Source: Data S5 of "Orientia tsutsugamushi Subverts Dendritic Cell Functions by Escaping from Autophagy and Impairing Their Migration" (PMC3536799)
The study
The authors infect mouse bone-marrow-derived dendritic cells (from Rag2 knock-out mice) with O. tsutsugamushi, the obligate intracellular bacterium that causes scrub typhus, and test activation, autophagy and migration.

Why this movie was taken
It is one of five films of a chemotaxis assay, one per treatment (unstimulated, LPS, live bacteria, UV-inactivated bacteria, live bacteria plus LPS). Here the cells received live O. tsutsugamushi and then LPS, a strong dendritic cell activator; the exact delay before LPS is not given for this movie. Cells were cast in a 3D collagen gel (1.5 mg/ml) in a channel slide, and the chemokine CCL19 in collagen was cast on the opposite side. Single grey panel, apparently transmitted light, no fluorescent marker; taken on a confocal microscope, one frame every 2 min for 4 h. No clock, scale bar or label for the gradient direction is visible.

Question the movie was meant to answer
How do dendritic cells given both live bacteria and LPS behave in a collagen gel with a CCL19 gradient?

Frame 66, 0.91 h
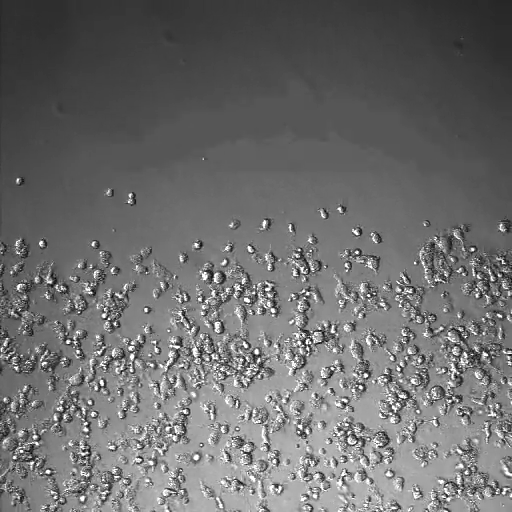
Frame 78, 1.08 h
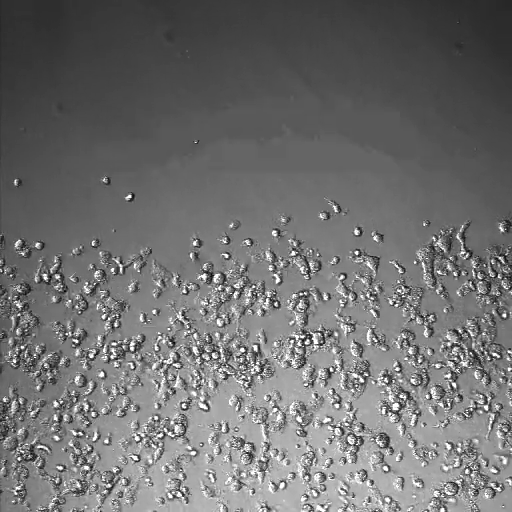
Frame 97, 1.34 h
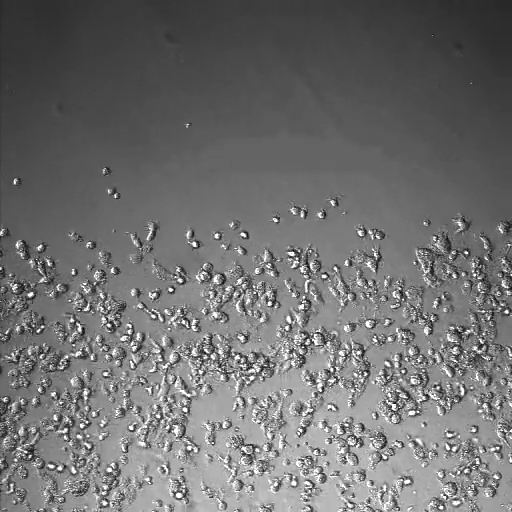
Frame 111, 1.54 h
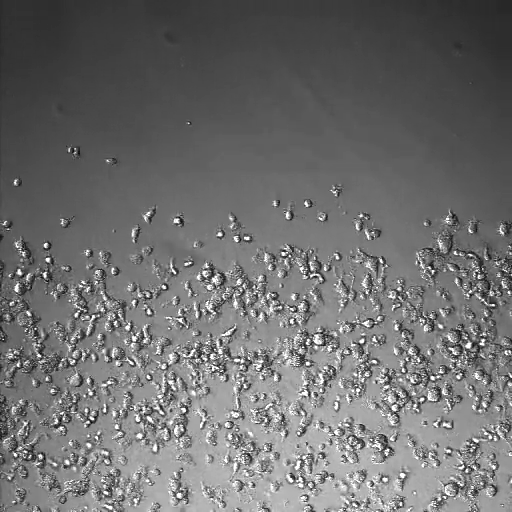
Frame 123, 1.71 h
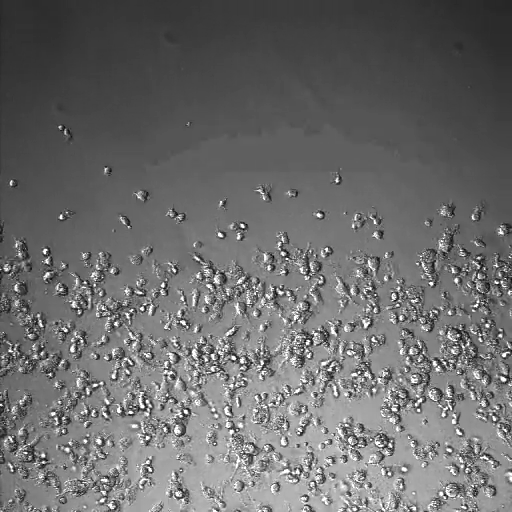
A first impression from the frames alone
Travel of isolated dendritic cells switches on late, at about the same time as forward bias. Seen: for over an hour cells ruffle, change shape and swap neighbours, but those already free in sparse gel rarely travel. From about 1.3-2 h they start moving, mostly toward open gel. My earlier tracking put cells moving more than half a diameter at about 15% of 6-min windows in the first hour and about 70% in the third. Known: a CCL19 gradient in a collagen chamber takes time to form, and CCR7 ligands can be chemokinetic as well as directional. Inference: escape from clumps cannot be the whole delay, because cells already free also wait. Late ligand arrival, late CCR7 induction, or a delay from live bacteria could each gate speed and direction together. The earlier start in the LPS-only film makes the last two worth testing, but that is one film per treatment.

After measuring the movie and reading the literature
Free dendritic cells travel late, many are newcomers
In one film, dendritic cells ahead of the crowd travel in 12% of six-minute windows in the first hour and 65% in the third, but about half of the cells free at the start simply stay parked while mobile newcomers join them, and what delays the newcomers is not tested.

Tests that came out against the first idea, or could not be run, come first. If CCL19 arrived as a travelling cue, front cells should start before rear cells; half-times of forward drift are 1.60, 1.60, 1.47 and 1.47 h from front to rear, with wide intervals. Replicate channels, labelled CCL19 and start times do not exist here. An automatic same-cell comparison gave three tracks, none switching.

What is seen: in this one film, cells ahead of the crowd travel in 9/76 windows in the first hour, 40/97 in the second and 112/171 in the third. The film has 120 true images and negligible drift, and the tracker finds early travel in the LPS-only film.

It is not a clean switch in waiting cells. Of 12 cells free in the first image, followed largely by eye, 6 stay parked to about 2 h or beyond, 2 move early, 3 appear to wait and then go, and 1 is unresolved. So the reader's point that free cells also wait holds for perhaps 3 of 12. Cells ahead of the line rise from 2-5 to 44, so newcomers dominate later counts. Without parked cells the fraction ramps 0.11, 0.23, 0.33, 0.60, 0.71, from 5-9 cells in the first three bins. Nor does forward bias clearly arrive with travel: early movers already score +0.32 to +0.58, on 9-19 windows.

A population delay remains. Emergence runs 0.9-1.3 h behind LPS-only and crowd drift grows from zero. The live-bacteria film never rises and the UV film shows only a weak front pulse.

The cause is untested. I favour CCL19 still building, viewed from an earlier stage than in the LPS-only film, at about 45%. Published 3D devices take 30-120 min and CCL19 spreads in collagen for hours, though a gradient exists within minutes. The lack of front-to-rear order fits whole-field recovery after casting about as well, and crowd activity does rise in the first hour. A delay from live bacteria also needs no position order; one film per arm cannot separate it. Late CCR7 is less likely, given high CCR7 in OT/LPS at 20 h.

The paper's Fig 5 pools four hours and shows no time course. A lower-looking OT/LPS speed there may partly reflect the slow start (inference). A delayed, rising motile fraction is already plotted for neutrophils in collagen with IL-8 (PMC3526591); what is left is one more case, in dendritic cells given bacteria plus LPS.

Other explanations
1. Whole-field recovery after casting, warming or gel settling, about 24%. For: no front-to-rear order; crowd image self-correlation falls 0.75 to ~0.63 over the first 1.3 h, so general activity rises too. Against: no such fall in the other four films' first hour.
2. Live bacteria delay the LPS response, about 12%. For: also position-free; live bacteria alone barely move; LPS-only starts earlier. Against: one film per arm, unknown start times; UV-bacteria also has a weak late front pulse.
3. Turnover of counted cells alone, about 12% as the whole cause (shown as a part). For: 6 of 12 first-image cells stay parked. Against: 3 of 12 seem to wait then go; newcomers come late; crowd drift rises.
4. Late CCR7 induction during filming, about 5%. For: position-free. Against: CCR7 at 20 h is highest in OT/LPS, 63.6%, if gel cells were stimulated as long, which is not stated.
5. Drift, splicing or tracking error, about 2%: drift negligible; the tracker finds 40-59% moving in hour one of LPS-only.

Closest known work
Nearest: PMC3526591 (passages opened): neutrophils in 3D collagen with IL-8 diffusing in; motile fraction against time is unaffected at short times, then rises to a maximum and falls. Same: delayed rise of motile fraction. Differs: cell, ligand, and cells filmed before stimulus. Left as new: the same kind of rise for dendritic cells after Orientia plus LPS, in one film.
PMC9234131 (opened): labelled CCL19 in collagen; gradient defined within minutes, quasi-stable by 3 h, half-distance spreading. No onset time in the text read; no infection.
PMC9395945 (passages opened): says 3D collagen devices take 30-120 min to form a gradient; own assay 2D.
PMC8033042 (passages opened): chemotaxis against chemokinesis to CCL19 under agarose; no lag in the passages read.
PMC4583262 (search abstract only): Toxoplasma-infected dendritic cells in collagen.
Five searches showed no paper on a delay after Orientia plus LPS.

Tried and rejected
Splices and drift: only repeated frames. Threshold, debris and isolation choices keep the rise. Front-to-rear wave: not found with 20-min bins or bootstrapped half-times; delays shorter than the CIs are not excluded. Automatic same-cell before/after comparison: 3 usable tracks, none switching (two parked, one moving forward before 1.3 h and then not). Seeded automatic follow of 9 first-image cells: none followed past 2.8 h, two lost at once. Time-shift match to LPS-only: inconsistent between front and crowd. Not possible here: replicate channels, labelled or uniform CCL19, start times. No scale on film, so pixels are kept.

